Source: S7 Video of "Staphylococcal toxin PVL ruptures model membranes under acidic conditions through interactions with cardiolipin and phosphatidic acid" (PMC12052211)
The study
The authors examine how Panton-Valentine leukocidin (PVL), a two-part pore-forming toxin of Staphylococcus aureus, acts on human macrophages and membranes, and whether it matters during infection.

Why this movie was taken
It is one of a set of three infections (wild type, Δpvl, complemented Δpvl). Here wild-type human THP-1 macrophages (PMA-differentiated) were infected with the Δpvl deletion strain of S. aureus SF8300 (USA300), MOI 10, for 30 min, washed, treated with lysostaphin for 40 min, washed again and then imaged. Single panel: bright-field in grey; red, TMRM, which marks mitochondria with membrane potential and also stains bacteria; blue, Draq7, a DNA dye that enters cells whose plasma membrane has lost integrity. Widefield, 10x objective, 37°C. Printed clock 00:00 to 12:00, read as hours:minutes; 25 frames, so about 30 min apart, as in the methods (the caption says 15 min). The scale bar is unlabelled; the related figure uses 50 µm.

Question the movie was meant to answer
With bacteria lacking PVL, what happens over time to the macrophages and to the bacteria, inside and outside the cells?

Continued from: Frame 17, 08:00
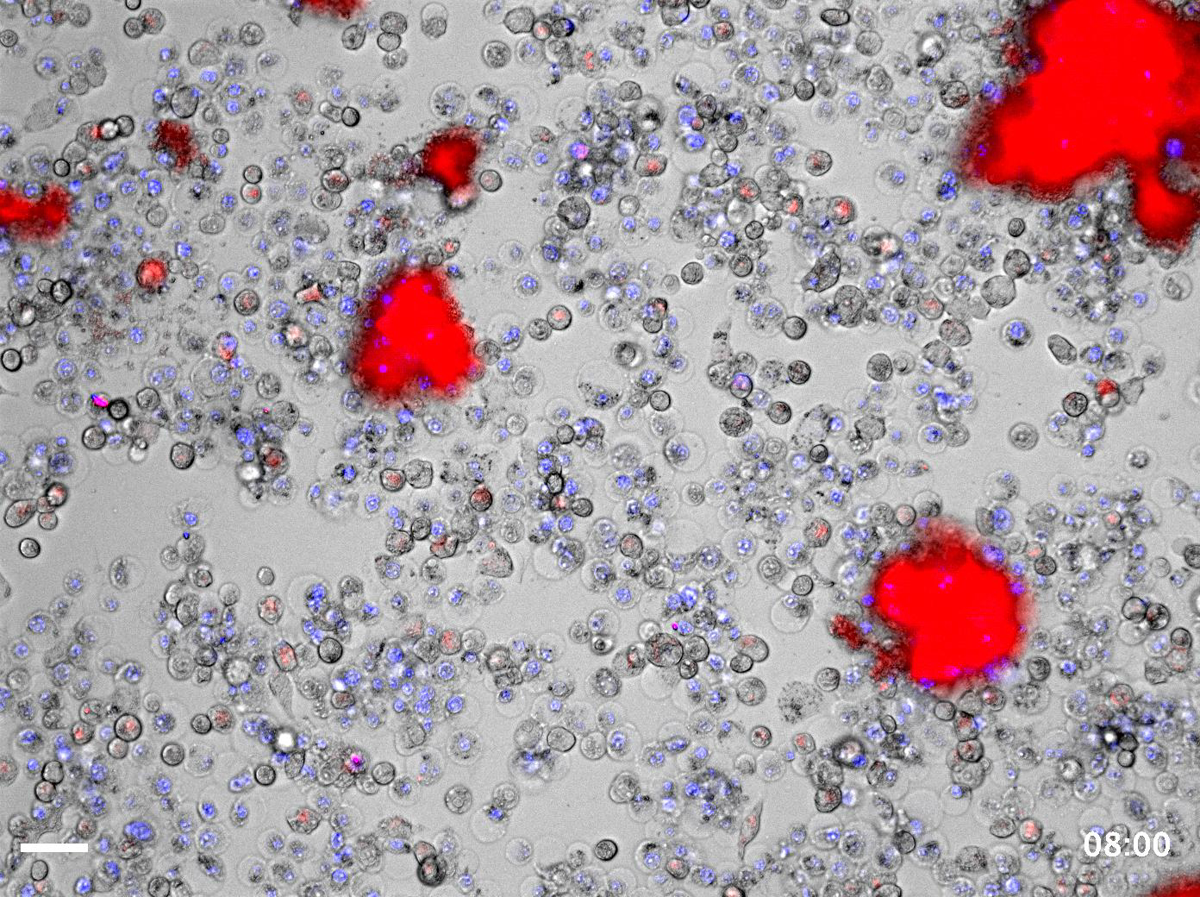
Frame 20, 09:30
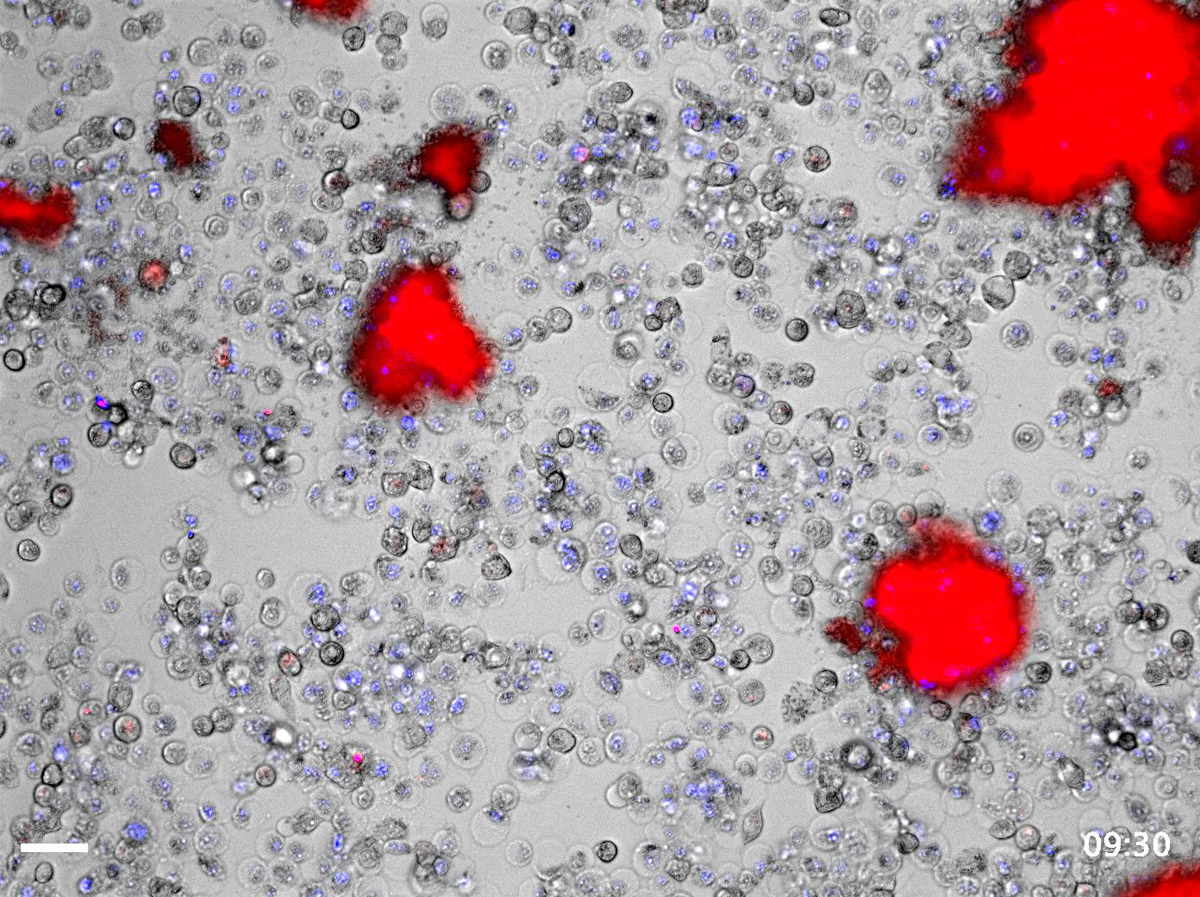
The macrophage population is close to functional collapse. Small TMRM-bearing objects away from colonies fall from about a hundred to about forty, mostly by 08:30. Numerous dark-rimmed cells still exclude Draq7, but the field has become nearly static, with little movement or change of shape from one time point to the next. Many survivors have therefore probably lost the energy to crawl before their membranes fail, although at least one still holds out a short process. Permeable nuclei continue to dim or fragment, consistent with ongoing DNA degradation, and pale ghosts stay where they died.

The stained colonies have slowed sharply: the largest gains about a tenth in area and the second and third less, mainly as a thin margin. Oxygen or nutrient limits could be slowing division and lowering bacterial membrane potential. Bacterial growth has not stopped everywhere, however. Between the small foci on the side away from the largest colony, granular patches grow denser and darker in bright-field with little or no TMRM. These are probably bacteria that are poorly polarised or short of dye, with host debris as an alternative, so stained area now undercounts them. The one-cell focus there loses about two fifths of its TMRM without expanding, so it shows no sign of outgrowth.

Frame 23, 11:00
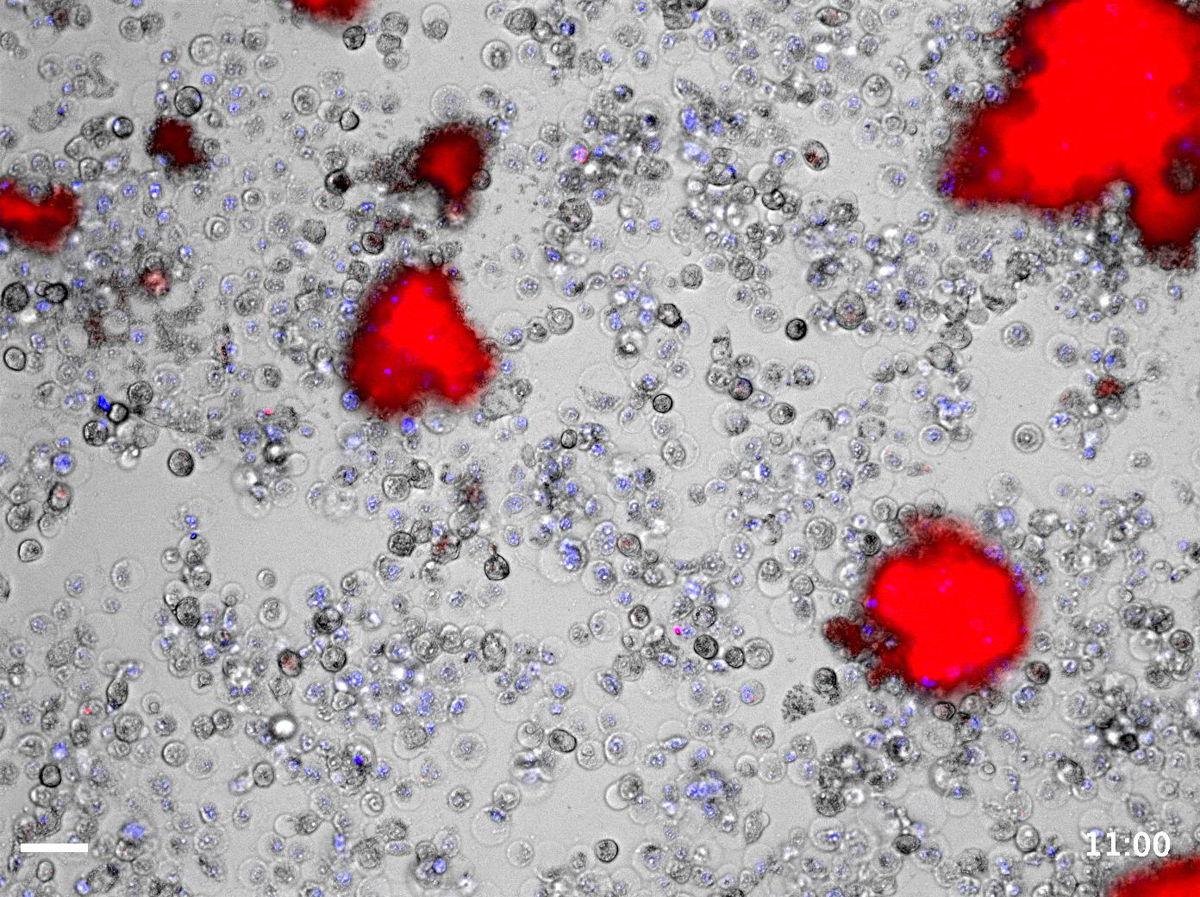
Little of the macrophage population is left to kill, and the stained colonies are nearing a plateau. A few dark-rimmed survivors turn pale or break down, and some of the remaining faint TMRM in single cells fades. Two compact Draq7-positive bodies lose their TMRM but keep Draq7, so that signal did not report living mitochondria; it was probably trapped dye or bacteria. Ghosts and many permeable nuclei stay in place, with Draq7 dimming slightly further.

Life persists in places. Below the granular patches, a macrophage without nuclear Draq7 spreads flat and draws out a thin process that reaches about three cell widths by 11:00. It must still have ATP and working actin, although it shows almost no TMRM, so weak TMRM alone does not mark a cell as dead.

The large colonies add only a thin edge, while granular material between the small foci keeps getting denser with almost no TMRM, and dark granular fringes extend beyond the stained colonies. These are probably bacteria with low membrane potential or too little dye, with host debris as an alternative. Late bacterial growth is therefore larger than TMRM shows.

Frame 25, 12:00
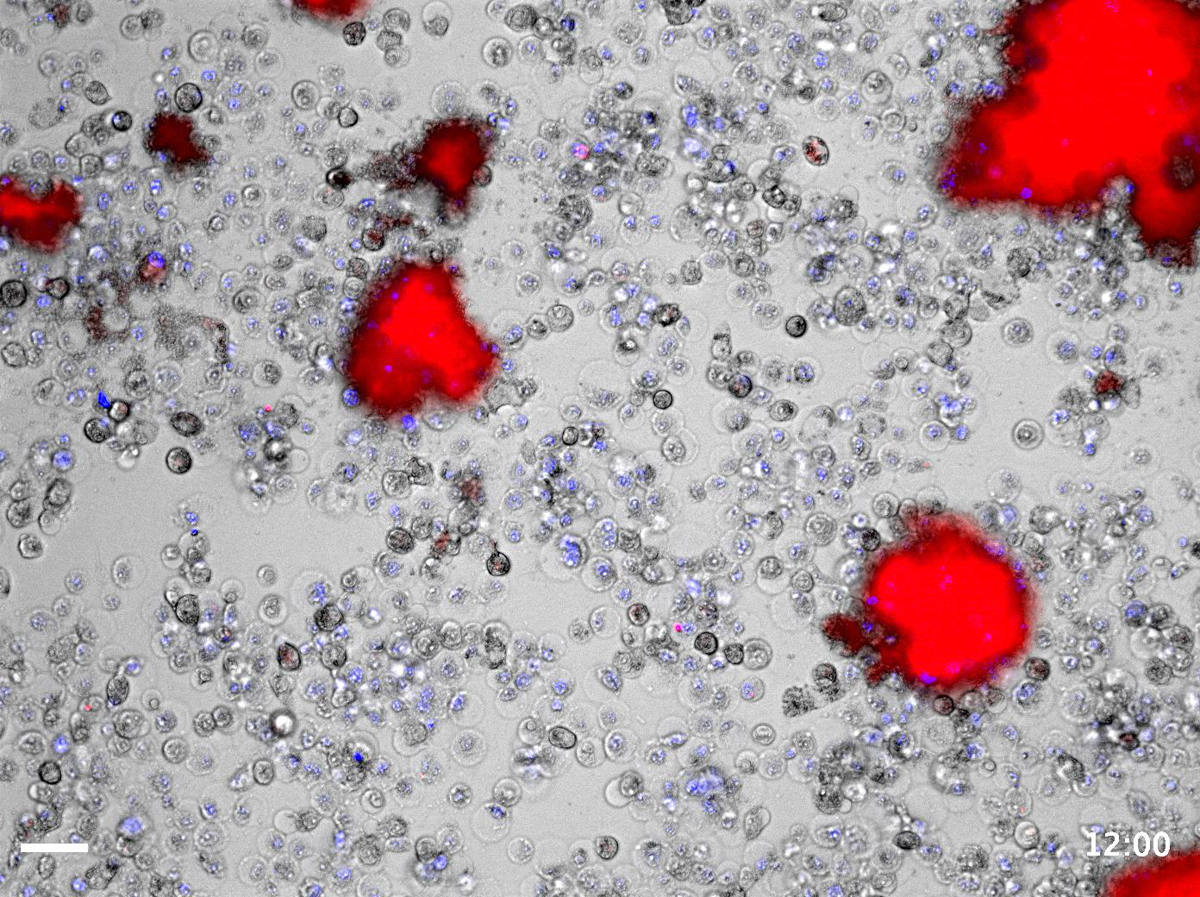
The stained colonies are near a plateau, but a few macrophages are still alive. The flat cell that had drawn out a thin process gathers into a spindle by 11:30 and rounds up roughly where it lay by 12:00, still without nuclear Draq7. Its intact membrane and working actin show that some cells outlast the wave of lysis, although rounding could also be an early step towards death. The one-cell, TMRM-filled focus that had stayed confined acquires Draq7 at its edge by 11:30 yet keeps some TMRM. If this is one cell, the membrane of a host that had held bacteria for hours has finally failed.

The large colonies hardly widen, probably limited by nutrients or oxygen. Between the small foci, a granular band that already carried weak TMRM keeps darkening, which supports its identification as bacteria. Both dyes brighten across the field at 12:00, so a rise in stain at that point is not evidence of new growth or death.

Overall, bacteria lacking PVL still escaped, multiplied and accompanied near-total macrophage lysis. PVL is therefore dispensable for this outcome; whether it speeds killing or escape requires the matched infections.

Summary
Macrophages engulf S. aureus and try to kill it in phagosomes, while lysostaphin and washing should remove most bacteria outside. Until 03:00 most macrophages held: they crawled and clumped, many kept TMRM, and only about fifty nuclei admitted Draq7. Containment was nevertheless failing at single corpses. One carried TMRM-stained granules, probably bacteria, at 01:30; macrophages pressed onto it at 02:30, and several were permeable by 03:00. All three large colonies trace back to such corpse sites and were expanding by 04:30. Lysis probably released bacteria and supplied nutrients.

Deaths were first clustered near bacteria, then from about 05:00 spread across the field. Detectable permeable nuclei, many inside pale ghosts, rose from about eighty at 04:30 to about 660 at 07:30. Secreted toxins other than PVL, growth inside cells or host death programmes could each explain this. Many macrophages lost TMRM before admitting Draq7, suggesting mitochondrial failure before rupture, although dye depletion may contribute. After 07:30 nuclei dimmed abruptly, probably through DNA breakdown or dye sharing. From 08:00 the stained colonies slowed, probably through nutrient or oxygen limits, but weakly stained granular growth continued between small foci. At 12:00 few intact macrophages remained, yet at least one had just changed shape.

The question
Without PVL, most macrophages first contain the infection (00:00 to 03:00), then most die lytically (mainly 05:00 to 08:00), while bacteria form large extracellular colonies (visible from 03:30 to 04:30) that nearly plateau by 12:00. PVL is therefore not required for macrophage lysis or bacterial outgrowth here. The bacteria inside cells remain unclear: 10x cannot resolve them, and TMRM also marks mitochondria. Growth from infected corpses is well supported, but bacteria that survived lysostaphin outside cells could have seeded some of it. In the paper's close-up movie of fluorescent wild-type bacteria, they multiply inside a macrophage before its nucleus takes up Draq7, then grow on in the remains.

The matched movies suggest that PVL speeds the process. Permeable nuclei peak at about 06:00 with wild type and 05:00 with the complemented strain, against 07:30 here, and stained colonies cover one percent of the field at about 04:00 in both, more than an hour earlier than here. These are single fields, and the complemented one began with about twice as many permeable nuclei, so replicates must settle the size of the effect. A small uninfected crop, stained differently, shows no clear rise in Draq7 over four hours.

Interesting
1. The three large colonies begin at corpses carrying TMRM-stained granules, and macrophages that reach two of them become permeable nearby soon after. Attempts to clear infected corpses may pass bacteria to new hosts; the sequence is clear at the first site, engulfment is a guess. Infect with mixed fluorescent strains and label macrophage membranes, then track at high magnification whether visiting cells take up bacteria and whether each colony is clonal.

2. Death spreads across the field within about two hours, even to an isolated macrophage at 06:30 to 07:00. Accumulating toxin could reach a threshold, or intracellular bacteria could trigger death on a shared schedule. The timing is clear, the cause uncertain. Transfer filtered medium from successive times to uninfected macrophages, and compare mutants lacking alpha-toxin, other leukocidins or phenol-soluble modulins, with and without pyroptosis inhibitors.

3. A few macrophages exclude Draq7 to the end; one spreads a long process by 11:00, then becomes a spindle and rounds up by 12:00. They may carry fewer bacteria, bind less toxin or repair membranes better; survival is fairly sure, the reason a guess. Sort late survivors, count their bacteria, profile toxin receptors and re-challenge them.

